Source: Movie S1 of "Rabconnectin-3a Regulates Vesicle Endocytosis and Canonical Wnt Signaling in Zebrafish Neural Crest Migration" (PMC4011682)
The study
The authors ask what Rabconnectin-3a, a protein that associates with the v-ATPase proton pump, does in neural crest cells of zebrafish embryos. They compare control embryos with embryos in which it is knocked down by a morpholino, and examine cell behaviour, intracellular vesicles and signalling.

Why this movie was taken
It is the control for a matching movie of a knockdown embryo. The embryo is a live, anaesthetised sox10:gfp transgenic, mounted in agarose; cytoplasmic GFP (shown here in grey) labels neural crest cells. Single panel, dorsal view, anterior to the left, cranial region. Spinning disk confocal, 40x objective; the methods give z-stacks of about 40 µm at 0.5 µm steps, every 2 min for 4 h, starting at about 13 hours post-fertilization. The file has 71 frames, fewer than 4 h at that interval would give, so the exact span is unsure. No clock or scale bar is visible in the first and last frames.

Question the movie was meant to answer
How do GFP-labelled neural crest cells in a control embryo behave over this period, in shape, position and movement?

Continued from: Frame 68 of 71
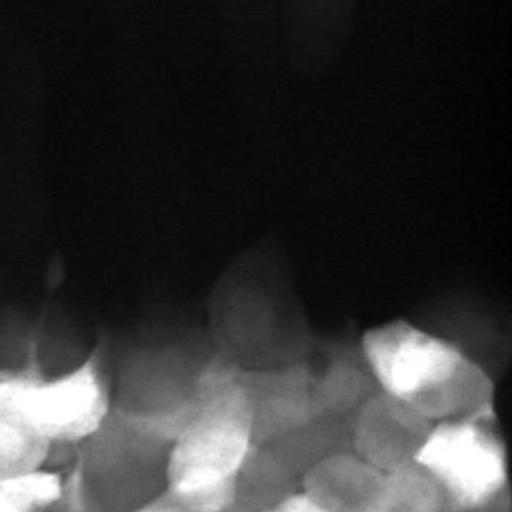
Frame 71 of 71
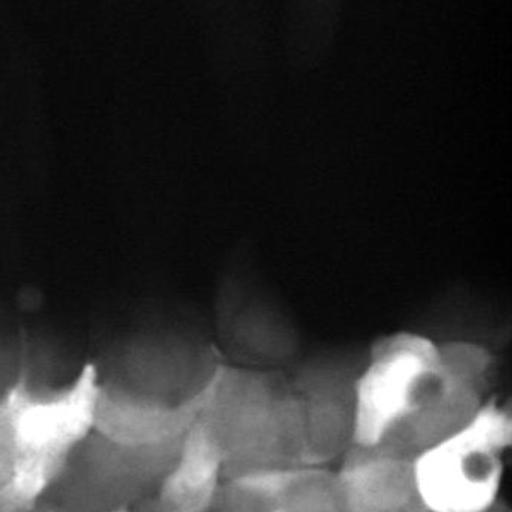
The crest cells end the movie still protruding and contracting as they shift anterolaterally. The most posterior bright cell opens a large, GFP-rimmed hollow, which sits at its medial edge inside a thin loop of cytoplasm. By the end, a smaller, round vacuole lies deeper in the body below a ragged protrusion. This resembles the arc cell's earlier sequence and again fits ruffle closure and macropinocytosis, although refocusing remains possible and uptake is unproven.

Its medial neighbour compacts, then extends a tapered arm laterally that thickens into a column. Anteriorly, the wedge cell draws its band into a narrow-waisted body, and its corner spike thickens into a blunt arm. The beaded tail behind it gathers into one round swelling on a fading thread, as a retraction fibre might when it shortens or breaks. Dim rounded bodies sit in the wedge cell's concave edge and in a neighbour's crescent, so the scalloped rear may partly reflect moulding around them.

Over the movie, these control cells polarise, exchange contacts and move laterally, leaving the medial region nearly empty of GFP, though tissue movement and focus contribute.

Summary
Cranial neural crest cells arise at the dorsal neural tube and, as known from other work, loosen epithelial contacts, bleb, become elongated and protrusive, and migrate laterally (PMC8296657). At 2 min per frame, this movie would span about 140 min.

The cells begin as loosely grouped, partly elongated neighbours (frame 1). By frames 10–25 (about 18–48 min) they polarise, extend spikes and bleb-like lobes, and at least one withdraws a long tail. From frames 29–43 (about 56–84 min), individual cells carry nuclei toward the sparse, probably lateral side, while a bright column narrows and, by frame 38, separates into two cells; one of these then slides its nucleus up behind its front. From frames 45–60 (about 88–118 min), followers wedge between leaders, and protrusions form and retract within a few frames. By frames 63–71 (about 124–140 min), spreading and compaction alternate, some rears stay tethered, and the medial region is nearly empty of GFP. Traction and rear contraction probably drive this; GFP shows neither force nor actin.

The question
The movie answers it partly. It clearly shows that control crest cells change shape, protrude, retract and exchange contacts: frames 16–25 show lobes and spikes, frames 33–38 the column separating, and frames 45, 60–63 and 68 short-lived fronts and scalloped rears. Movement toward the probable lateral side is well supported where nuclei outpace or diverge from neighbours (frames 25–29, 36, 38–41, 55 and 58). Cells remain in contact as a moving group rather than dispersing singly.

Mean GFP in the medial third of the field rises to a peak near frame 26, then falls about ninefold by the end, while the lateral third brightens about fourfold by frame 61. This fits a lateral shift of the population, but net speed and the migrating fraction remain unsettled because the tissue itself shifts anteriorly throughout and sometimes medially (frames 1–10) or laterally (frames 19–25 and 55–71), and focal change and cells leaving view contribute. The midline is not identifiable. In the matching knockdown movie, most labelled cells stay packed in a compact band, but it shows a different field and one embryo, so Rabconnectin-3a's role cannot be judged from this pair alone.

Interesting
1. Large GFP-excluding vacuoles may form from edge loops and move inward (frames 45–47 and 69–71), and one then persists (to about frame 67). This could be macropinocytosis, perhaps retrieving membrane or receptors. Confidence is low to moderate, since refocusing could mimic it. Large vacuoles, sometimes several per cell, also appear in the knockdown movie, so they are not peculiar to control cells. Test with extracellular dextran, a membrane marker and a pH sensor in both.

2. Low-GFP cells move and wedge between bright ones (frames 25–38 and 47–58); a small internal vacuole helps follow one of them, with a short gap. They could be late-expressing crest or another tissue exploiting gaps. Confidence is moderate that they move, low on identity. Test with a ubiquitous nuclear label, a second crest marker and lineage tracing.

3. Some cells have concave rears slung between strands or fitted around dim rounded bodies, and one trailing strand beads and gathers into a round swelling (frames 68–71). The rears could reflect tension between lingering adhesions or moulding by neighbours. The swelling could be a breaking retraction fibre or a migrasome, a vesicle that forms on such fibres and is reported in zebrafish gastrulae (PMC10397319). Confidence is high in the shapes, low in their cause. Test by laser-cutting a strand, imaging actin and myosin, and labelling membranes and migrasome markers.

